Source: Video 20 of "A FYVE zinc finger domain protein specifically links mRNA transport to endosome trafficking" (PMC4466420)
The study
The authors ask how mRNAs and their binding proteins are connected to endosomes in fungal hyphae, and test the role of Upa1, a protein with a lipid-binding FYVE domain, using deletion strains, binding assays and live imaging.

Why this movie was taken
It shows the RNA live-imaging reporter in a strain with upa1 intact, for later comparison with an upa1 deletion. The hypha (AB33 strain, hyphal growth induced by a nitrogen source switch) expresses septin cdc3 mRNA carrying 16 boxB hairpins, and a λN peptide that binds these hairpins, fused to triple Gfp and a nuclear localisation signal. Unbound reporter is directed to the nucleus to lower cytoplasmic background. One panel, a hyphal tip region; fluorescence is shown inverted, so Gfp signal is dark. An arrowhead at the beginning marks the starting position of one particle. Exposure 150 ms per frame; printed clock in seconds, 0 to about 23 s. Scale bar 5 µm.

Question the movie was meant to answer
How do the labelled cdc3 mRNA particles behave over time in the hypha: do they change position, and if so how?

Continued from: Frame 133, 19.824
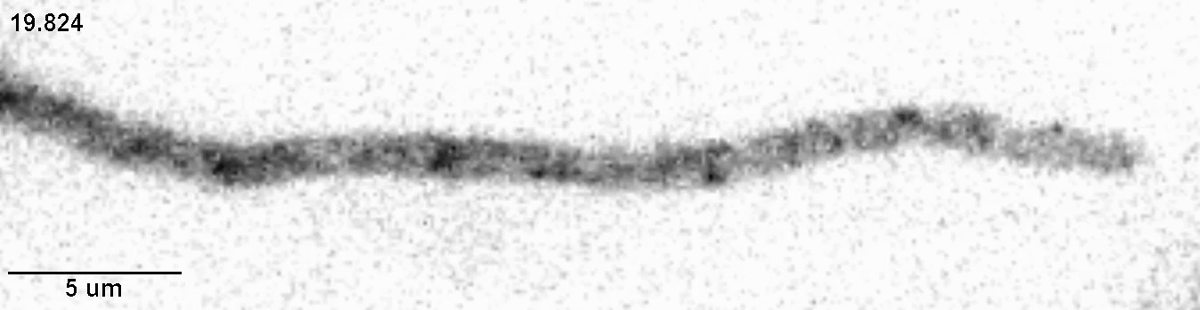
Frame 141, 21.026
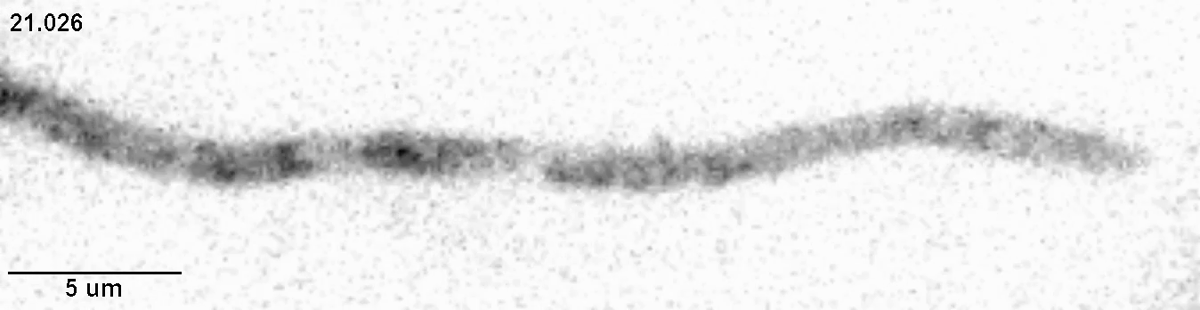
The returning cdc3 mRNA particle keeps moving away from the growing tip, at about 3 µm/s, so passing the slow particle did not stop it. Its focus goes from about 17.7 µm behind the apex to 18.3 µm at 19.97 s and about 19.5 µm by 20.42 s, although it is faint in the later steps. It then enters the dense reporter around the lingering focus about 20.5 µm back and cannot be followed. A compact focus about 21.7 µm back at 21.03 s lies close to where the same speed would put it, but that patch could have produced it instead. Dynein remains a probable driver.

Signal recurs near 17.2 µm back after the runner has left, as early as 20.12 s, and forms a compact focus at 20.88 s. The slow particle therefore probably stayed behind, making pick-up or exchange less likely.

Just behind that spot, a pale stretch that has kept its place at about 18–19 µm becomes nearly hypha-wide by 21.03 s. It may be an organelle excluding reporter, such as a vacuole, and need not reflect mRNA transport. Nearer the tip, no run is traceable.

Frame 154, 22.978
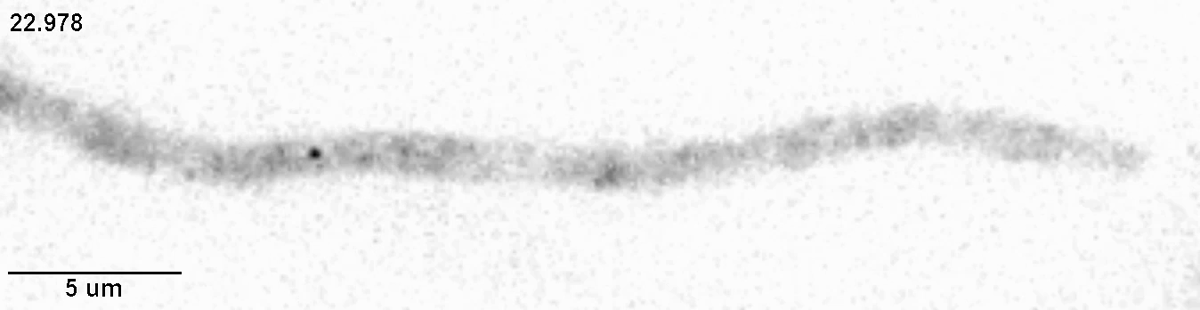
The returning cdc3 mRNA particle probably continues away from the growing tip, then pauses. The compact focus about 21.7 µm behind the apex at 21.03 s is followed by one near 22.5 µm at 21.33 s and 22.8 µm at 21.48 s. That is about 2.5 µm/s, which strengthens the earlier tentative match. Weaker signal on the same path, near 23.2 µm at 21.63 s and 24 µm at 21.93 s, leads to a compact focus about 24.6 µm back from 22.23 s, so this is probably the same particle, now stopped. A brighter focus near 25 µm at 21.78 s does not fit that path and may be another particle. The stopped focus keeps its place until 22.68 s and drifts about 0.4 µm tipward by 22.98 s, too little to call a reversal. Its carrier may be between two runs, or caught in crowded cytoplasm.

The focus is most prominent at the end, but the surroundings pale everywhere at once, so better focus and contrast scaling could explain this without added mRNA.

Closer to the tip, a focus recurs about 16 µm back at 21.33, 22.68 and 22.98 s. It may be a lingering particle; the broad patches around it show no directed movement.

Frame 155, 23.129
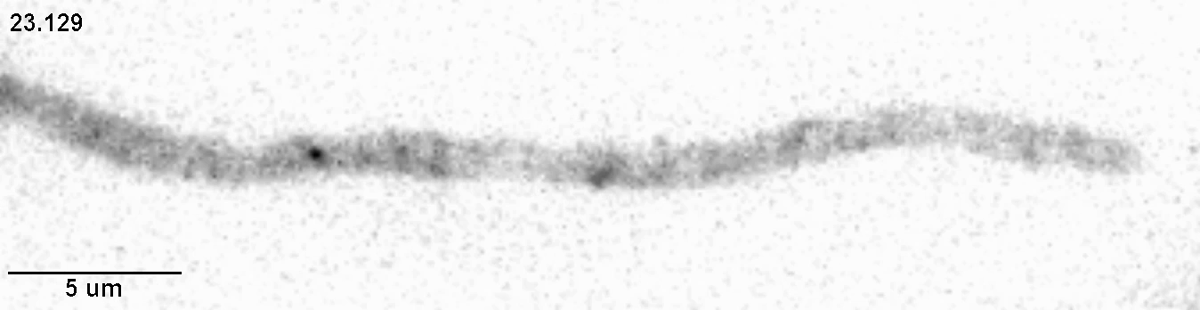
The cdc3 mRNA particle about 24 µm behind the apex stays paused, and its small tipward shift does not continue, so it has not begun a return run. It moves less than 0.1 µm in this 0.15 s step, whereas a carrier at the earlier 3 µm/s would cover nearly half a micrometre. It has now held within about half a micrometre for some 0.9 s. Its carrier may be detached from active motors or held by a local obstacle, but neither can be seen here.

The focus about 16 µm back also moves only about 0.2 µm, consistent with another lingering particle. Reporter darkens along the hypha and its rear patches reshuffle, with no directed mRNA movement.

Over the whole movie, then, cdc3 mRNA particles in this upa1-intact hypha shuttle: they run several micrometres to the tip, turn there and run back, at roughly 2–3 µm/s, between pauses. This fits motor-driven endosomal transport, but the movie alone cannot show whether Upa1 is needed.

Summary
The hypha grows at its tip and moves cdc3 mRNA along its length in both directions. Many λN-Gfp3 reporters can bind each transcript, so mRNA particles appear as compact foci over unbound cytoplasmic reporter. The marked particle ran from 7.5 µm to within 0.7 µm of the apex in 2.1 s, about 3 µm/s, turned within about 0.3 s and withdrew to 7 µm or more by 5.6 s, with two short pauses; faint signal suggests it went on to about 11 µm. A second delivery run started about 10 µm back at 8.0 s, possibly the same particle turned round, and reached the apex near 11.8 s. After about 0.75 s there, the particle returned, reaching 9.6 µm by 16.5 s, then, by a weaker link, 16 µm by 19 s. It passed a slow particle at 17 µm, was near 19.5 µm at 20.4 s, and may be the particle paused about 24 µm back at the end. From other work, kinesin-3 and dynein probably drove these runs by pulling Rrm4-bearing endosomes [PMC4148197, PMC9249222], but neither motors nor endosomes are labelled here.

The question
The cdc3 mRNA particles do change position. They make directed runs of several micrometres toward and away from the tip, at roughly 2–3 µm/s, separated by pauses, and they reverse at the tip. The clearest case is one particle followed to the tip and back at 0–5.6 s; delivery recurs at 8.0–11.8 s and return at 12.5–16.5 s, with a clear rearward run at 18.9–20.4 s. Other particles linger or creep, as at 16.7–19.1 s, so bulk flow cannot explain the motion. The movie answers the question clearly for the existence of bidirectional, processive shuttling. It answers only partly for how far one particle travels, because foci fade behind about 8–10 µm and identities across the gaps are probable at best. It shows one hypha and cannot test whether Upa1 is needed.

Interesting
1. Both particles that reach the apex leave again, after less than 0.3 s in the first case and about 0.75 s in the second. Quick returns fit dynein already waiting at microtubule plus ends, and show that at least part of the cdc3 mRNA is not unloaded at the tip. The first turn is followed without a gap; the second arrival is fainter. Imaging labelled dynein with the mRNA, and measuring many dwell times, would test this.

2. The first particle fades near 11 µm at about 7.2 s, and the second delivery starts near 10 µm at 8.0 s. One particle may therefore be shuttling repeatedly, perhaps by its carrier hopping between microtubules of opposite polarity. This is a guess, because the signal between is at noise level. A brighter or photoactivated label on single particles would test it.

3. A runner passes a slow particle at 19.1–20.1 s, and the slow signal reappears in place afterwards. A pale stretch of cytoplasm keeps its position just behind it, about 18–19 µm back, throughout the movie. The slow particle may be tethered, off its carrier, or hindered by an organelle such as a vacuole that the runner gets past on another microtubule. The passing is probable, the cause a guess; co-imaging microtubules, Rab5a and a vacuolar dye with the mRNA would separate these.

